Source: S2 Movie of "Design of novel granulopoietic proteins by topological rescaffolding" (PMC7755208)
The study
The authors take the main receptor-binding site (site II) of the cytokine G-CSF, which normally stimulates blood progenitor cells, and place it by computer design onto smaller, simpler protein scaffolds. They then test the designed proteins for structure, receptor binding and effects on cells.

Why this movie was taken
It is part of the live-imaging tests on NFS-60 cells, a mouse hematopoietic cell line used to measure G-CSF-type activity. Here the cells are cultured with Moevan, one of the designs, for about 10 days. Companion movies show PBS only, another design (diSohair2) and recombinant human G-CSF. The 10-day experiment in the paper used 258 nM Moevan on surface-immobilized cells; that this movie has the same conditions is likely but not stated. Single greyscale transmitted-light panel; no fluorescent marker is mentioned. Imaging system: probably IncuCyte S3. Clock printed as days, hours, minutes, from 0d 0h 0m to 9d 16h 0m; frames about 4 h apart (calculated). Scale bar 400 µm; field 1.75 x 1.29 mm.

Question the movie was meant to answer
Does the number of NFS-60 cells change over time in the presence of Moevan, and if so, when and how?

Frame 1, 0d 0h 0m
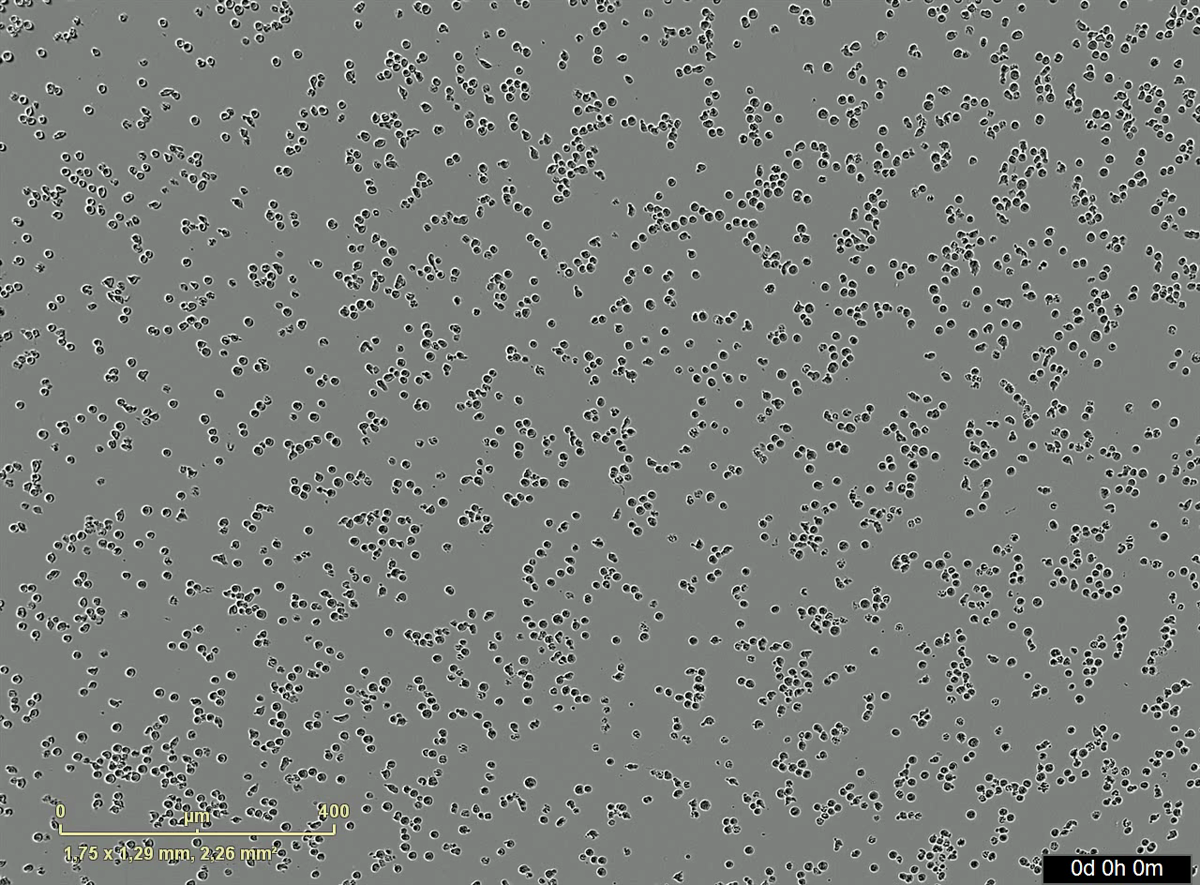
NFS-60 cells are mouse myeloid progenitor-like cells that depend on cytokine for survival. In other work, G-CSF binds its receptor mainly through site II and, by bringing receptor chains together, activates JAK-STAT, MAPK and Akt signalling (PMC9135769), which drives division and holds back apoptosis. Without such a signal these cells do badly: in the untreated companion movie most are already shrunken and granular within about 8 hours. Moevan carries a copy of site II on a simpler scaffold, so the experiment asks whether this surface alone, without the rest of G-CSF, can engage the receptor productively enough to sustain and expand the population. Because the readout is cell number, it reflects the balance of division and death, not receptor activation directly.

At the start, the population is sparse, with roughly 2,500 cells scattered as singles, short chains and small clusters and most of the surface free, so space does not yet limit growth. Most cells are round and smooth-edged, roughly 10–14 µm across, as expected for intact blood progenitors that do not spread. A minority are shrunken, lobed or elongated, with small fragments nearby; some are probably dying or damaged by handling, though others may be motile or touching neighbours. One frame cannot show a response to Moevan; it sets the baseline.

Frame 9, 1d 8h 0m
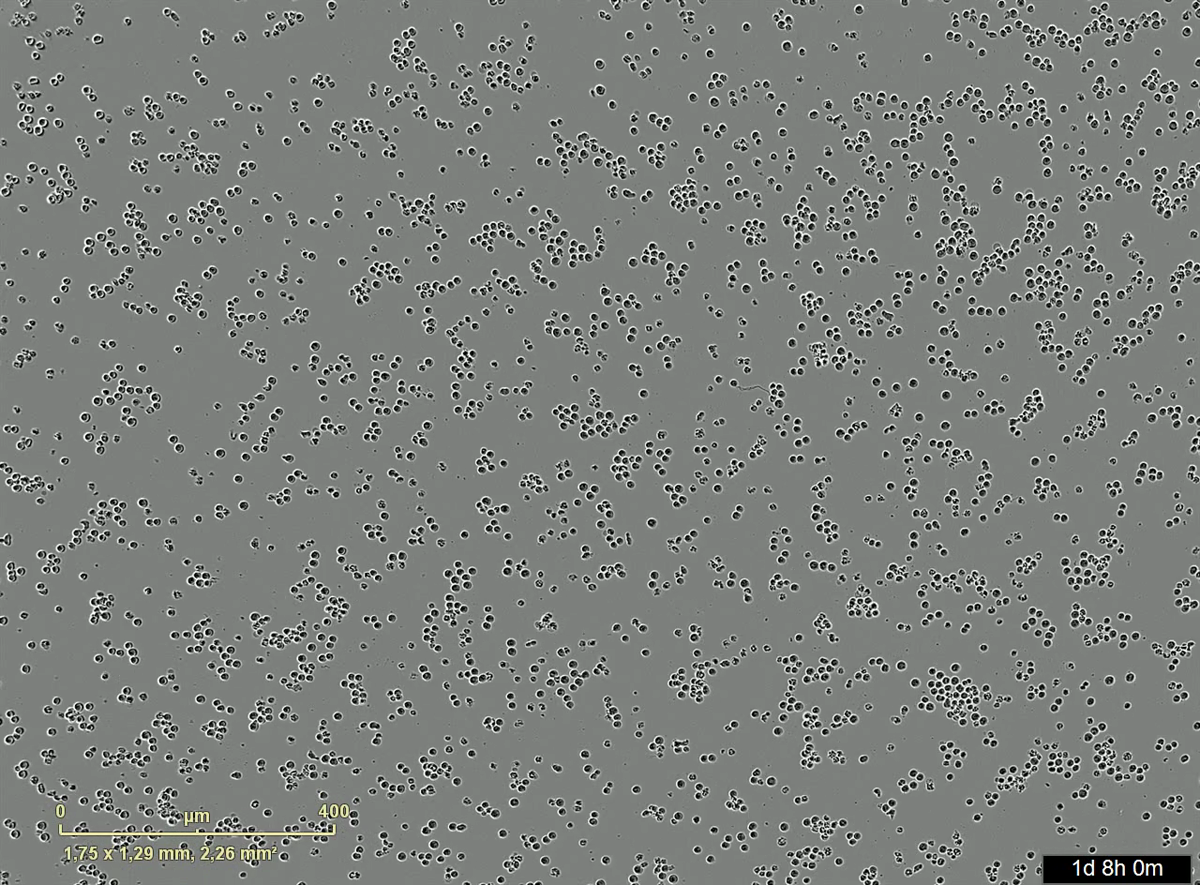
Over these 32 hours the NFS-60 population mostly holds its number rather than expanding strongly. Cell number is flat for about the first 16 hours and then creeps up, probably by around 10% by 1d 8h, although fragments of dying cells make so small a gain uncertain. In well-stimulated cultures, including the G-CSF companion movie, NFS-60 cells double about once a day, so here they are either cycling slowly, still adapting to Moevan, or dividing about as fast as they die. Small shrunken bodies and fine specks become more common, which fits some death and fragmentation, but most cells remain round and smooth-edged. That persistence is itself informative: in the untreated companion movie most cells shrink within about 8 hours and over half the countable bodies are lost, so Moevan probably already supports survival.

The main visible change is spatial. Scattered cells and loose chains gradually become compact groups, the largest holding a few dozen cells, with clearer space between them, and the share of cells with five or more close neighbours roughly doubles. Loosely attached cells probably drift together and adhere, and daughters staying together could contribute; frames hours apart cannot separate these. Clustering alone is therefore not evidence of proliferation.

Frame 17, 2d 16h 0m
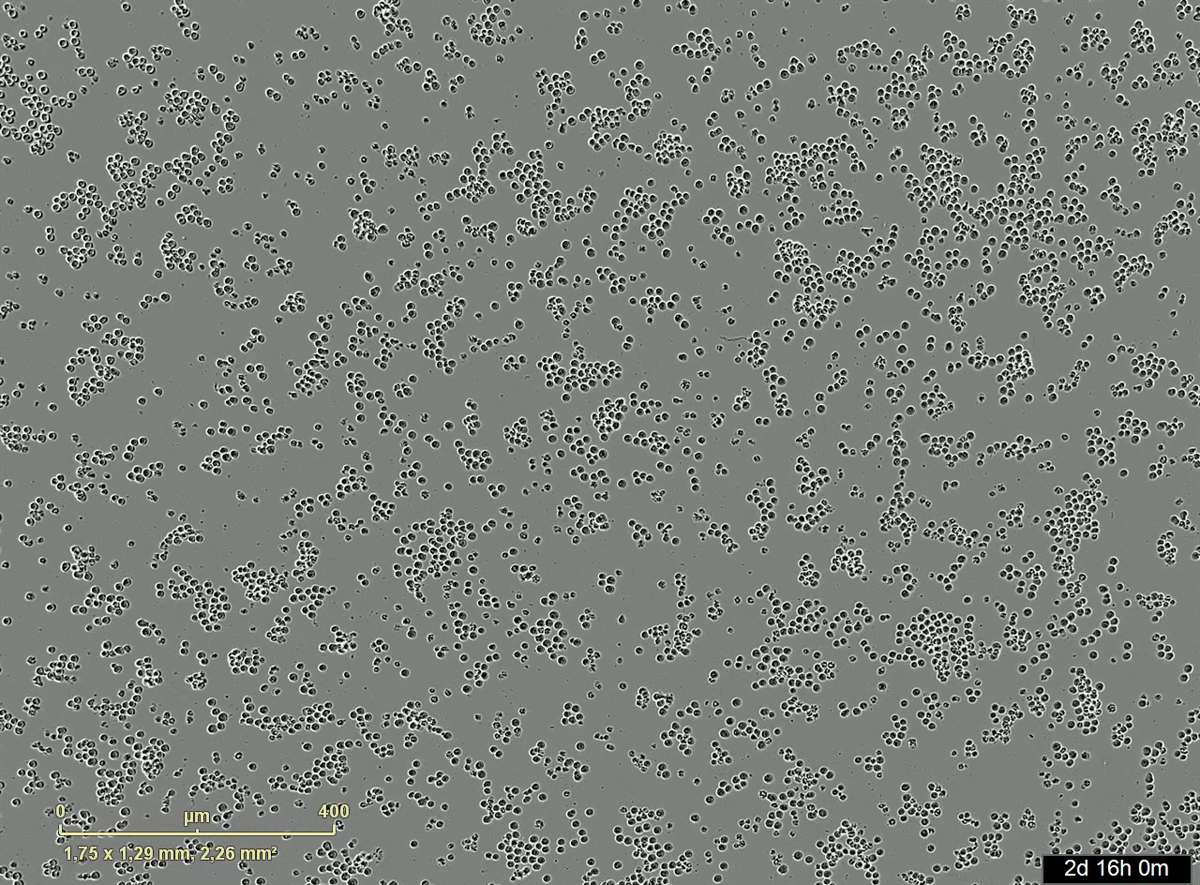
The NFS-60 population now shows clear net growth, as division outpaces loss. Cell number rises by about 40% since 1d 8h, and intact round cells cover about a quarter to a third more surface. The rise is steady across the whole interval and spread over the field, so local crowding alone does not explain it. It corresponds to a doubling time of roughly two and a half days, much slower than the daily doubling of strong stimulation.

Many groups enlarge where they already stood, and several now hold dozens of cells. This fits daughters staying beside their mothers, although neighbouring groups also shift and merge, so aggregation continues. Shrunken bodies and specks persist between healthy cells, so some death probably continues too.

A plausible reading is that Moevan's site II engages enough receptor to support JAK-STAT survival and cycling signals, with a slow start while responsive cells outgrow dying ones. In the untreated companion movie the cells have shrunk and show no growth by this time, which argues against growth on residual cytokine or serum and against late settling of floating cells.

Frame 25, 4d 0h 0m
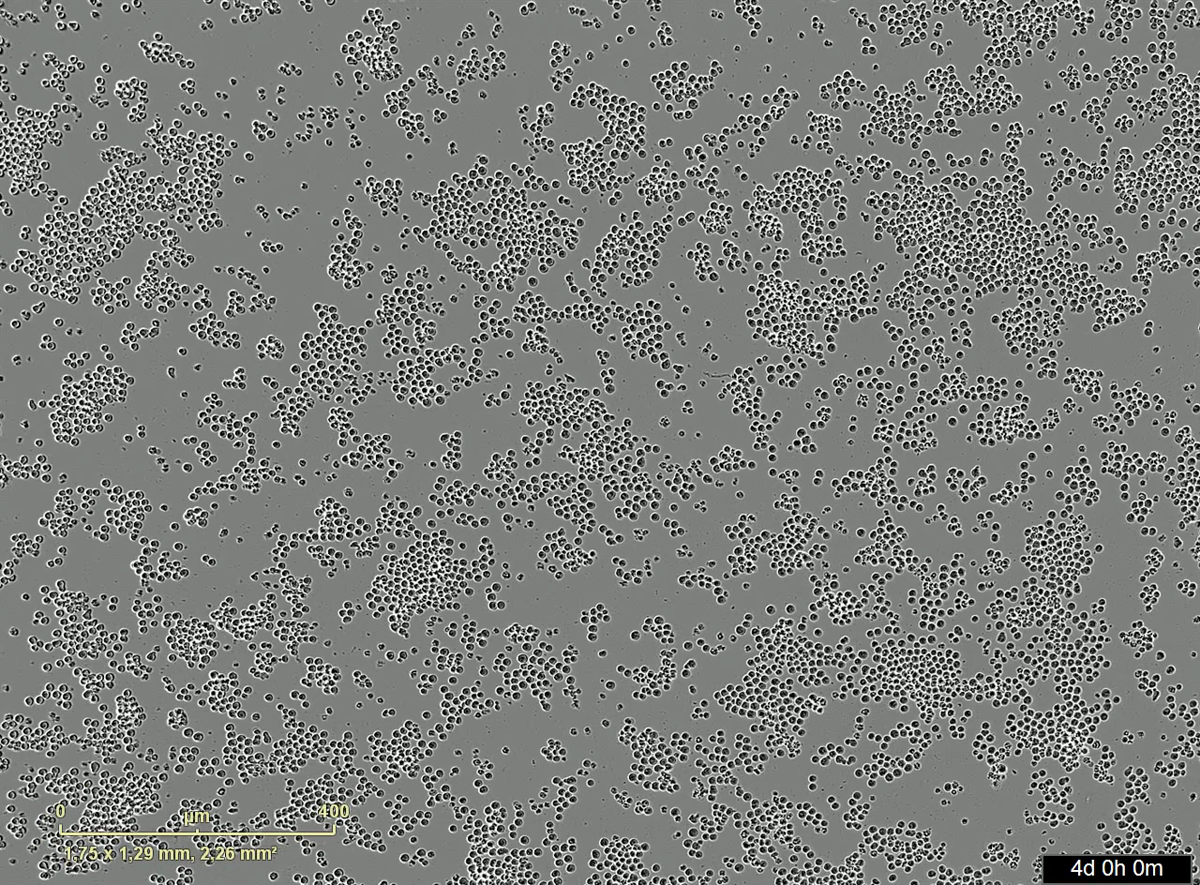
The NFS-60 population has moved into sustained expansion, with division clearly outpacing death. Cell number is about 1.5 times that at 2d 16h, and the rise continues without a pause. The doubling time is now about 50 hours, faster than in the previous interval but still about half the pace of the G-CSF companion culture. Covered surface grows by a similar or slightly smaller factor. Late settling of floating cells explains the growth poorly, because the gain continues days after plating and is concentrated in existing groups.

One open ring of a few dozen cells fills in and becomes a dense patch at nearly the same place, as expected if daughters stay beside their mothers. Elsewhere loose groups join into patches of a hundred or more cells, so adhesion and drift still contribute. Most cells remain round and smooth-edged, with only scattered shrunken bodies.

Moevan is probably still engaging enough receptor to maintain survival and cycling signals, perhaps in a growing responsive fraction; the untreated companion culture shows no growth over the same days. Much surface is free, so space is not yet limiting overall.

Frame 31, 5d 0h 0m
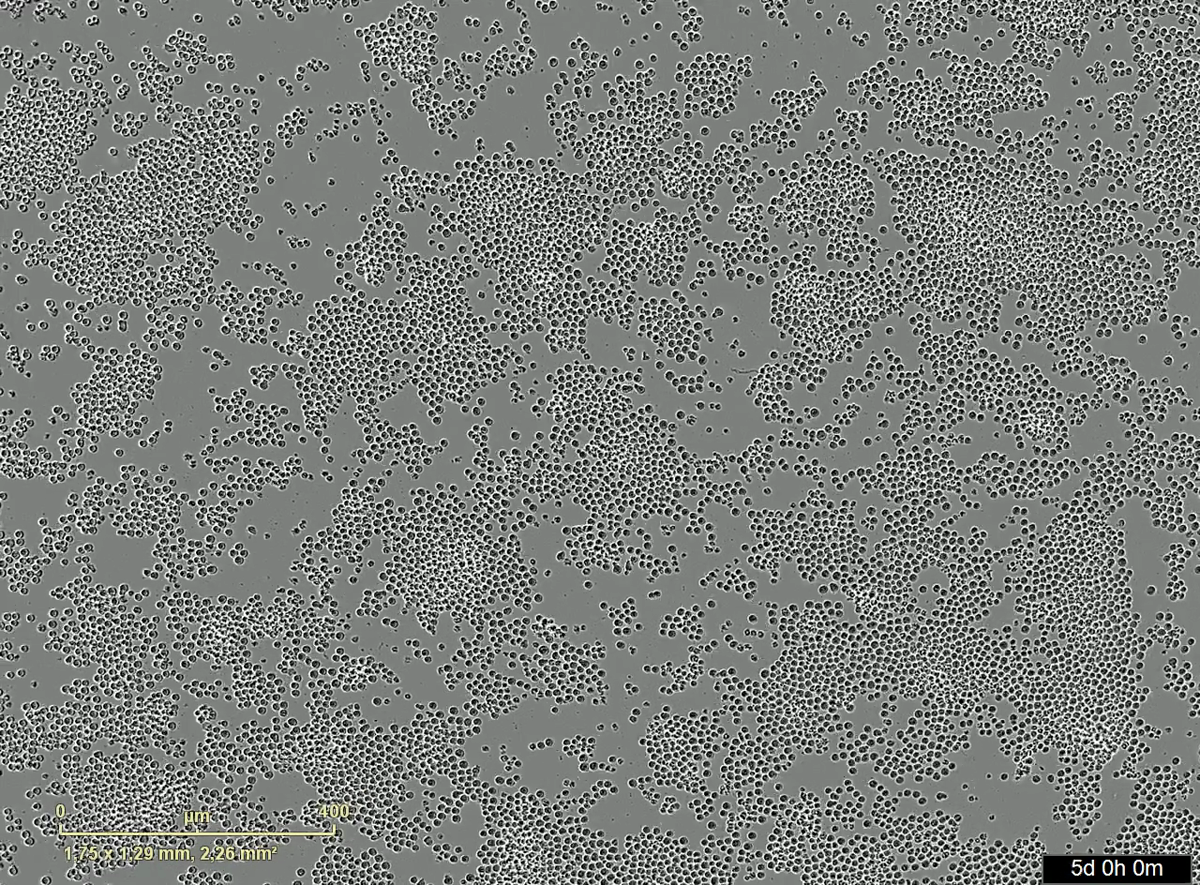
The NFS-60 population keeps expanding steadily, with division still well ahead of death. Cell number rises about 1.45-fold in this day, a doubling time of about 45 hours that is slightly quicker than in the previous interval, with no step or pause. Covered surface rises less, by about 20–35%, because cells also pack more closely: those at the centres of the largest patches look smaller, brighter-edged and tightly pressed together, which suggests squeezing and perhaps some piling up. Area therefore now understates cell number.

Existing patches grow outward and fill gaps until neighbours join, and some now form continuous sheets several hundred micrometres across. Most remain near where they stood, which favours local production of daughters over long-range gathering. Shrunken bodies remain a small minority, so survival signalling appears adequate for most cells.

Five days in, sustained growth makes brief carry-over of earlier cytokine an unlikely explanation and fits continued receptor stimulation by Moevan; factor-independent growth is also unlikely, since the untreated companion culture never recovers. Open surface remains, so crowding is so far only local.

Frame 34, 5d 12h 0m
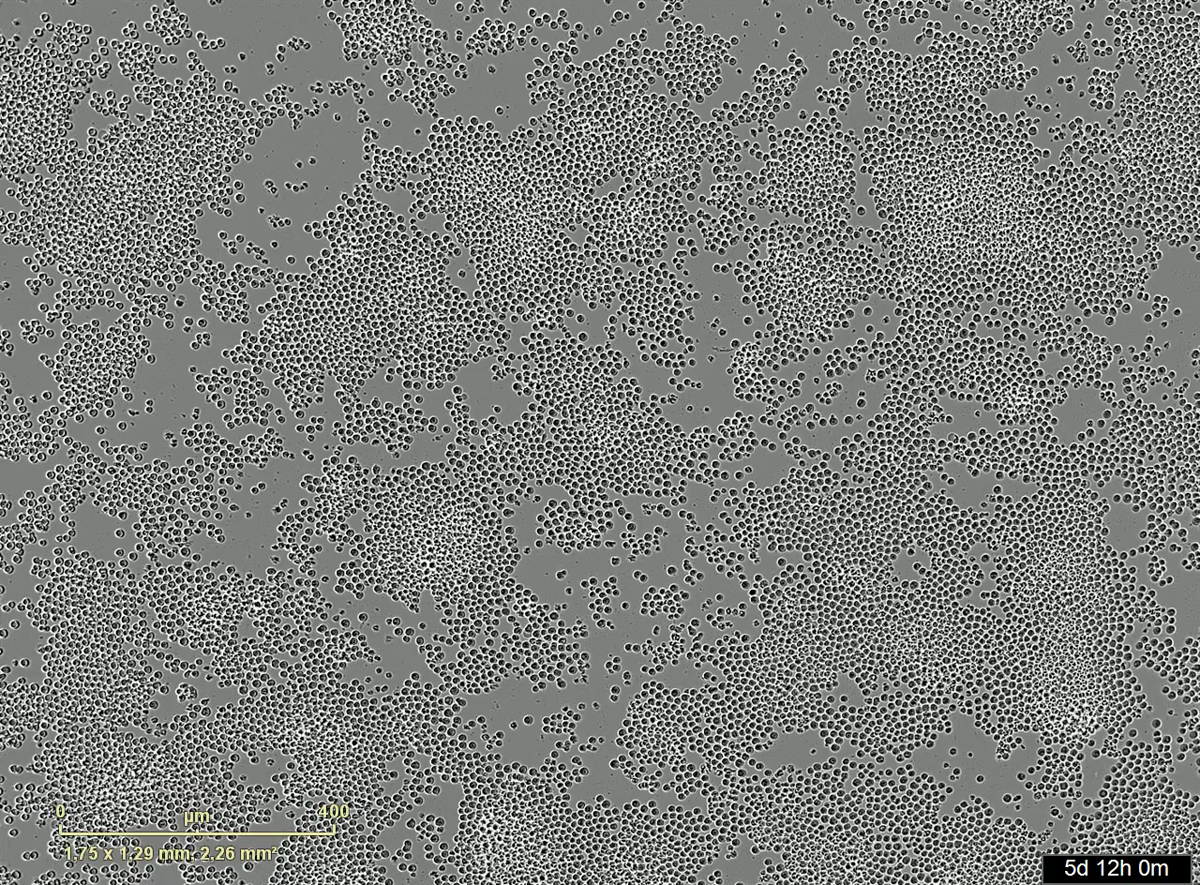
The NFS-60 population continues to expand at a similar pace, with division still outpacing death. Cell number rises by about a fifth in these 12 hours, gradually, which matches a doubling time of roughly 45 hours. Covered surface rises by only about 8–15%, so part of the gain goes into tighter packing.

Neighbouring groups now join into broad sheets. In the middle of the field, cells fill the gap between two large patches and link them, while small satellite groups are absorbed into larger ones. Some clear spaces persist, and loose groups shift or tighten, so adhesion and drift still shape the layout alongside new daughters. The zones of small, bright-edged, crowded cells widen within the largest sheets, probably because daughters accumulate faster than they can spread outward.

Shrunken cells remain few, and crowded regions show no obvious wave of death. Survival signalling, plausibly through Moevan-engaged receptor, and nutrients therefore still seem sufficient, although these images cannot measure either directly.

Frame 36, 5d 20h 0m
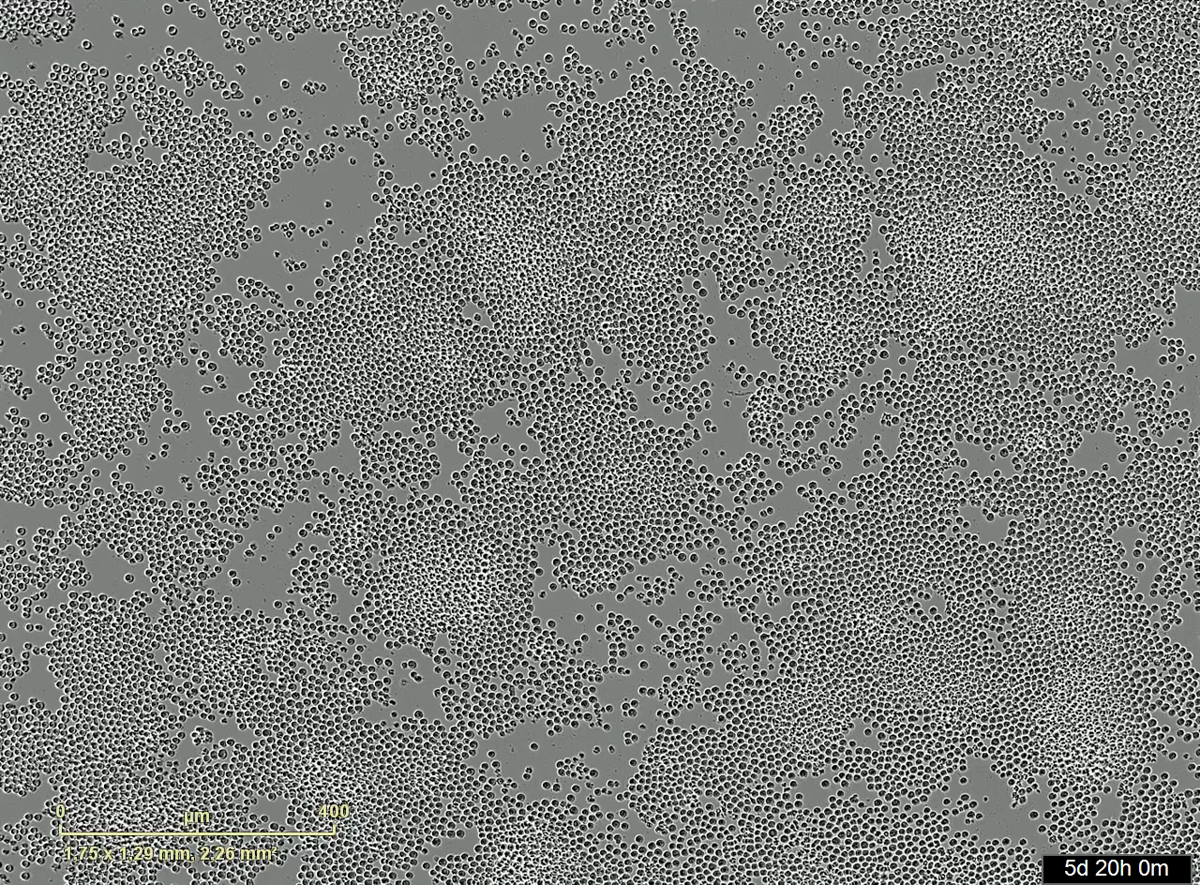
The NFS-60 population keeps expanding, with division still ahead of death. Cell number rises by about 8–9% in eight hours and covered surface by only about 3–6%. The earlier doubling time of about 45 hours predicts roughly 13% more cells, so growth may be slowing slightly, but the interval is too short to be sure.

Growth now mainly closes gaps. The central patch broadens, links more fully with the sheet above it and takes in a small group below, while cells narrow the clear channels around it; about a quarter of the remaining open surface is taken. This fits daughters being pushed into free space at patch edges, helped by adhesion between neighbours. The whole layout shifts together, most likely by stage offset, so this shift is not migration.

Crowded cores persist and neighbouring packed areas become more continuous, yet most cells remain round and shrunken bodies stay few. Moevan-dependent survival signalling is therefore still plausible, with no visible sign of nutrient or cytokine exhaustion.

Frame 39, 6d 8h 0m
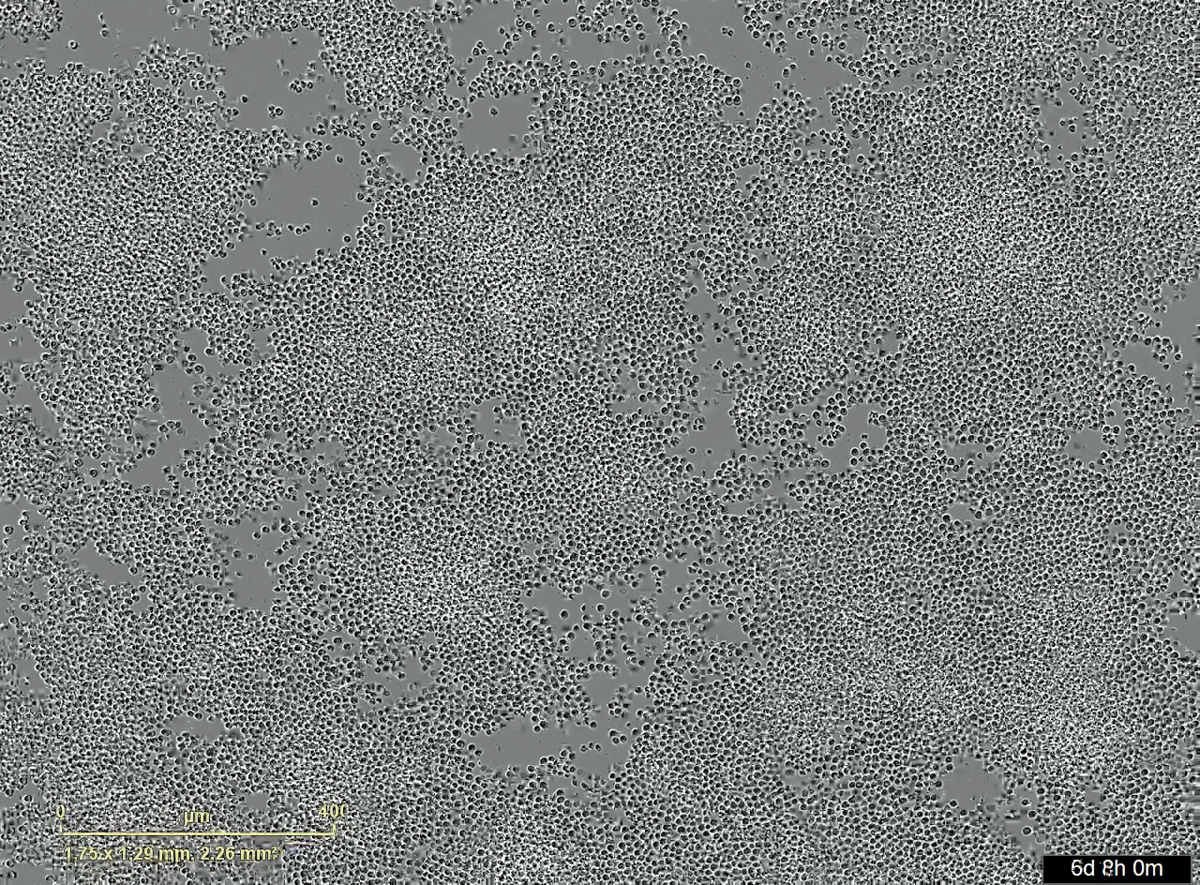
The NFS-60 population continues to take open surface, but space is becoming limiting. Cells already covered about nine tenths of the field 12 hours earlier, and they now take about another quarter of the remaining gaps, which raises covered area by only a few percent. The earlier doubling time of about 45 hours predicts roughly 20% more cells, but the difference need not mean slower division, because daughters can also pack into existing sheets, where covered area no longer tracks number.

Patches on both sides of the former channels have merged into an almost continuous layer, with cells filling the gaps around the central patch. A few larger clearings persist in place, so expansion still seems to proceed from local edges. The crowded, bright-edged cores spread and join, probably through squeezing and some piling up, since these suspension-type progenitors lack strong contact inhibition.

No clearing or mass collapse appears, consistent with continued Moevan-supported survival, although smearing from video compression now hides individual dying cells.

